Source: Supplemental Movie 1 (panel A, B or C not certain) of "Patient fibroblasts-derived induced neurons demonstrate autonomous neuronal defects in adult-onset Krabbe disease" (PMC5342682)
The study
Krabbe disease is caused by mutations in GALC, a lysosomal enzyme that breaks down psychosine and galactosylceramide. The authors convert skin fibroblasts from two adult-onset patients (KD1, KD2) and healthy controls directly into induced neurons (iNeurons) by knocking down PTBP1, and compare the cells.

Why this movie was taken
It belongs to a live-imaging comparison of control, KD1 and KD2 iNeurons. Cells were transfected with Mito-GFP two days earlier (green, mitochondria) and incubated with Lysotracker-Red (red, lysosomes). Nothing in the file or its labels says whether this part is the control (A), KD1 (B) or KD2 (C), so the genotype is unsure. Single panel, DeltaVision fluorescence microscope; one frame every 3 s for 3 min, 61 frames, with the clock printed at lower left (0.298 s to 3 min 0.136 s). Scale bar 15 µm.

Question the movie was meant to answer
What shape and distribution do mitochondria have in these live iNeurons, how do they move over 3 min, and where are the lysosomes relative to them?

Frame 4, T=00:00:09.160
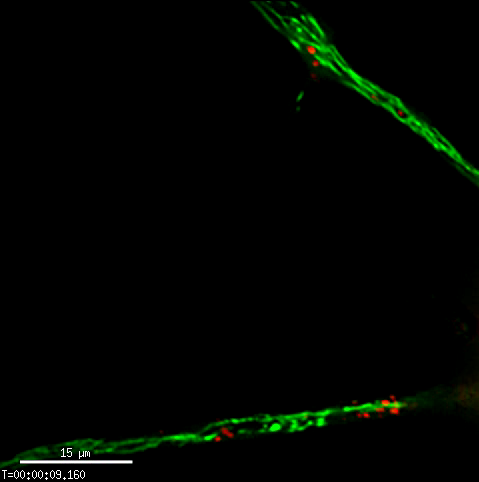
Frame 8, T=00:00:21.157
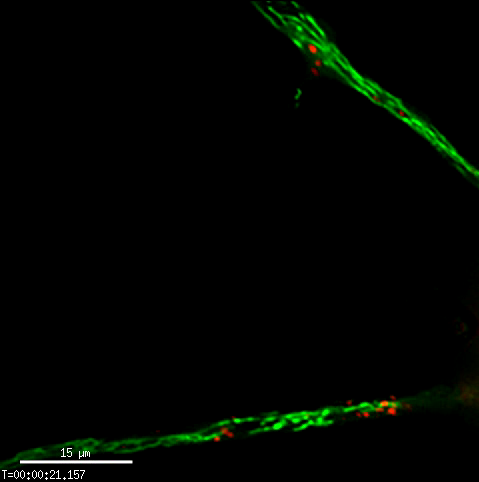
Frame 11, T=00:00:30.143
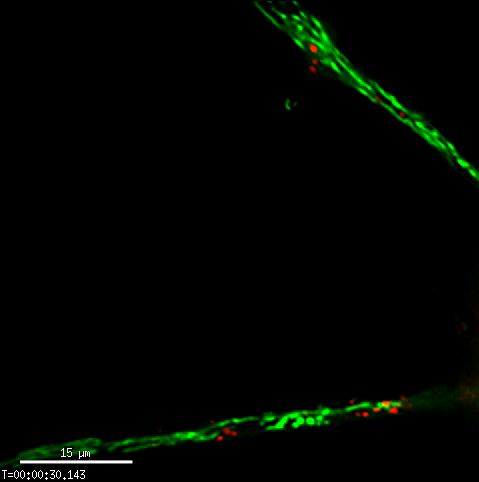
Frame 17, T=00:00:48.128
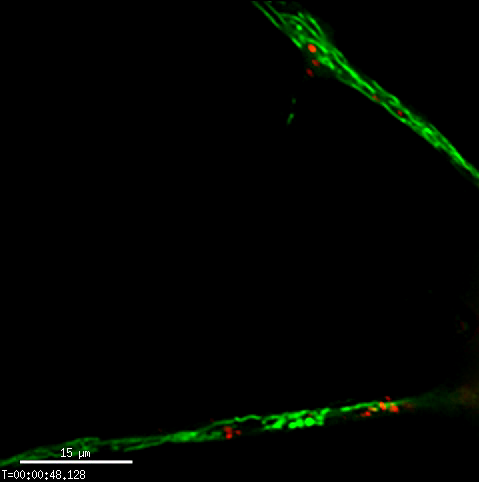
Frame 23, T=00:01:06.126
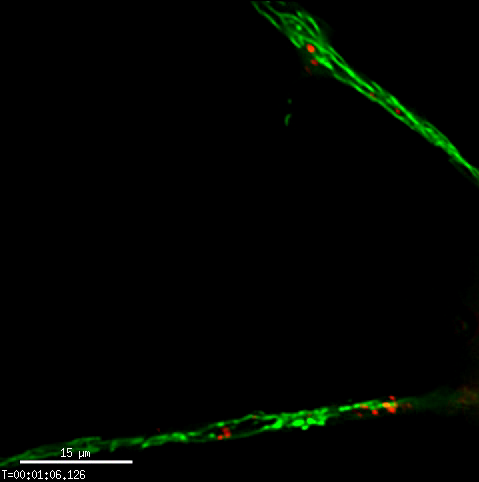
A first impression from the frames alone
The isolated mitochondrion circles its small neighbour and never gets more than about 3 µm away, as if on a leash. Seen: the mobile mitochondrion lies on the shaft side of its neighbour at 9-21 s, swings past its outer flank at 24-30 s and lies beyond it at 39-81 s. It is back on the shaft side at 90-99 s, then repeats the flank-to-far-side path between 102 and 147 s. Centre-to-centre distance stays near 1-3 µm, and the mitochondrion curls or turns crosswise at each passage. The notes treated this as stop-and-go transport with reversals; the repeated path around one nearly fixed point is a different pattern. Inference: the two could be the visible ends of one mitochondrion joined by a thin, under-filled membrane nanotunnel, or could share an ER or cytoskeletal tether. Motors on crossing microtubules in a thin lamella of limited width would also confine it. Thin tubes linking mitochondria are known in other cells.

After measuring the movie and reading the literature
A lone mitochondrion shuttles past a small neighbour
In one induced neuron, probably from a patient, a single mitochondrion leaves a thick process and passes a small dim neighbour twice within about 3 µm, but it is not seen to make a full circle and the images cannot show whether the two are joined.

First, what cannot be settled: whether the two mitochondria are physically linked. That needs photoactivation and membrane, ER and microtubule labels, and there is one pair in one recording.

The field matches the KD2 zoom of Fig. 6A, so the cell is probably from patient KD2. Beside a widening of the upper process lie a bright Mito-GFP rod about 2 µm long and a small dim spot. In 54 of the 58 frames from frame 4 on, both can be told apart, and their centres stay 1.0-3.3 µm apart. The rod makes two outward passages past the spot and one return, bending as it goes.

Some of the first reading does not hold. The spot is present in frames 1-3, and the rod emerges from the shaft in frame 3, about 3.7-3.9 µm away. They did not begin as two ends of one short mitochondrion. No full circle is resolved: the rod keeps to the side away from the shaft, and the return overlaps the spot. The radius changes threefold.

The tests for a leash are mixed. Against it, the rod's steps barely correlate with the spot's, and its overall spread is the same whether measured from the spot, the shaft or the laboratory frame (1.59, 1.60, 1.56 µm). For it, the far stop recurs within 0.08 µm relative to the spot but is 0.7-0.8 µm apart in the other frames. A small branch carrying both bodies would do the same. Resampled walks stay as close in 4.5-22% of runs, and in 44% when the real steps are reordered.

The bridge test is also mixed. In frames 16-24 a signal of 0.2-4 counts lies on the axis and not beside it, in 9 of 9 frames and both file versions. In frames 50-61, with longer gaps, it is absent in 12 of 12. Compression ghosts are nearly as strong. A synthetic 4-count bridge was detected in 21 of 21 frames, a 2-count one in only 12-13. A fainter tube, or one clipped away before encoding, remains possible.

The likeliest account is ordinary stop-and-go transport with reversals in a small thin side structure, past a fragment carried by that structure. Structure, tracks and motors are inferred. A control field has a lone mitochondrion crossing a thin lamella, with no partner; none of 13 viewed KD1 frames shows a pair.

The source passages, Fig. 6 and supplement do not describe the event. The nearest opened paper, PMC7478960, resolves motor-driven mitochondrial tubules. What is new here is only one described pair.

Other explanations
1) Nanotunnel or thin tubule between the two (about 9%). For: on-axis signal in 9 of 9 frames 16-24 (0.2-4.1 counts; sides 0-0.7); far stop repeated in the neighbour's frame; contact at frames 12-13 and 30. Against: in frames 50-61, with the longest gaps (1.5-2.3 µm), on-axis signal is 0-0.5 in 12 of 12 frames and never exceeds both sides. The early signal has the size of compression ghosts (1.5-3.1 counts beside the axis in 50-61) and could be ghost or defocused rod light. The pair did not start as two ends of one short rod. Sensitivity: an added 4-count bridge exceeded both sides in 21 of 21 frames, a 2-count bridge in only 12-13. Signal lost below the black level before encoding cannot be recovered.
2) Shared ER, cytoskeletal or membrane tether (about 10%). For: same neighbour-frame repeat. Against: edge gaps up to 2.3 µm are too long for a direct contact site; weak step coupling. No label.
3) Passive movement in a protrusion (about 5%). Against: pauses broken by single steps of 1 µm or more.
4) Drift or display artefact (about 1%). Against: both file versions agree; sampled shaft shift is at most about 6 px.

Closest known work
Nearest opened: PMC7478960 (passages) - mitochondrial dynamic tubulation: thin tubules extended and retracted along microtubules by KIF5B, with matrix GFP transfer through transient connections. Same: short-range out-and-back motion. Differs: tubules are resolved and tested there; here none is established. Left as new: only the description of one rod passing one neighbour twice.
PMC6513570 (opened, passages): nanotunnels in human muscle, 38 vs 2.1 per 100 mitochondria in mitochondrial disease vs control. Differs: fixed 3D EM.
PMC5599611 (opened, passages): Myo19 moving to filopodia tips and back after H2O2. Same kind of compartment perhaps; no stationary partner.
PMC5342682 (source, opened, passages): same recording, morphology and mean speed.
PMC6751374 (abstract only): dynamic mitochondria in zebrafish growth cones, occasionally filopodia.
Contact and tether searches returned no orbiting pair.

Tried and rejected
Bridge test, first form: its window included body edges, so it was replaced by a measurement of the gap centre with added synthetic bridges as positive control. Result mixed: above both sides in 9 of 21 frames, all in 16-24. Confinement: 4.5-22% (resampled blocks) or 44% (reordered steps), not significant and not decisive. Step coupling weak. Reference-frame test mixed: far stop favours the neighbour frame, overall spread favours none. My earlier statement that both stops are reused was wrong for the flank stop. Full circling: not found. Drift, focus and duplicates checked. Control: a free thread-like mitochondrion slides across a branch crotch without a partner. KD1: no isolated pair seen in 13 frames at high gain.

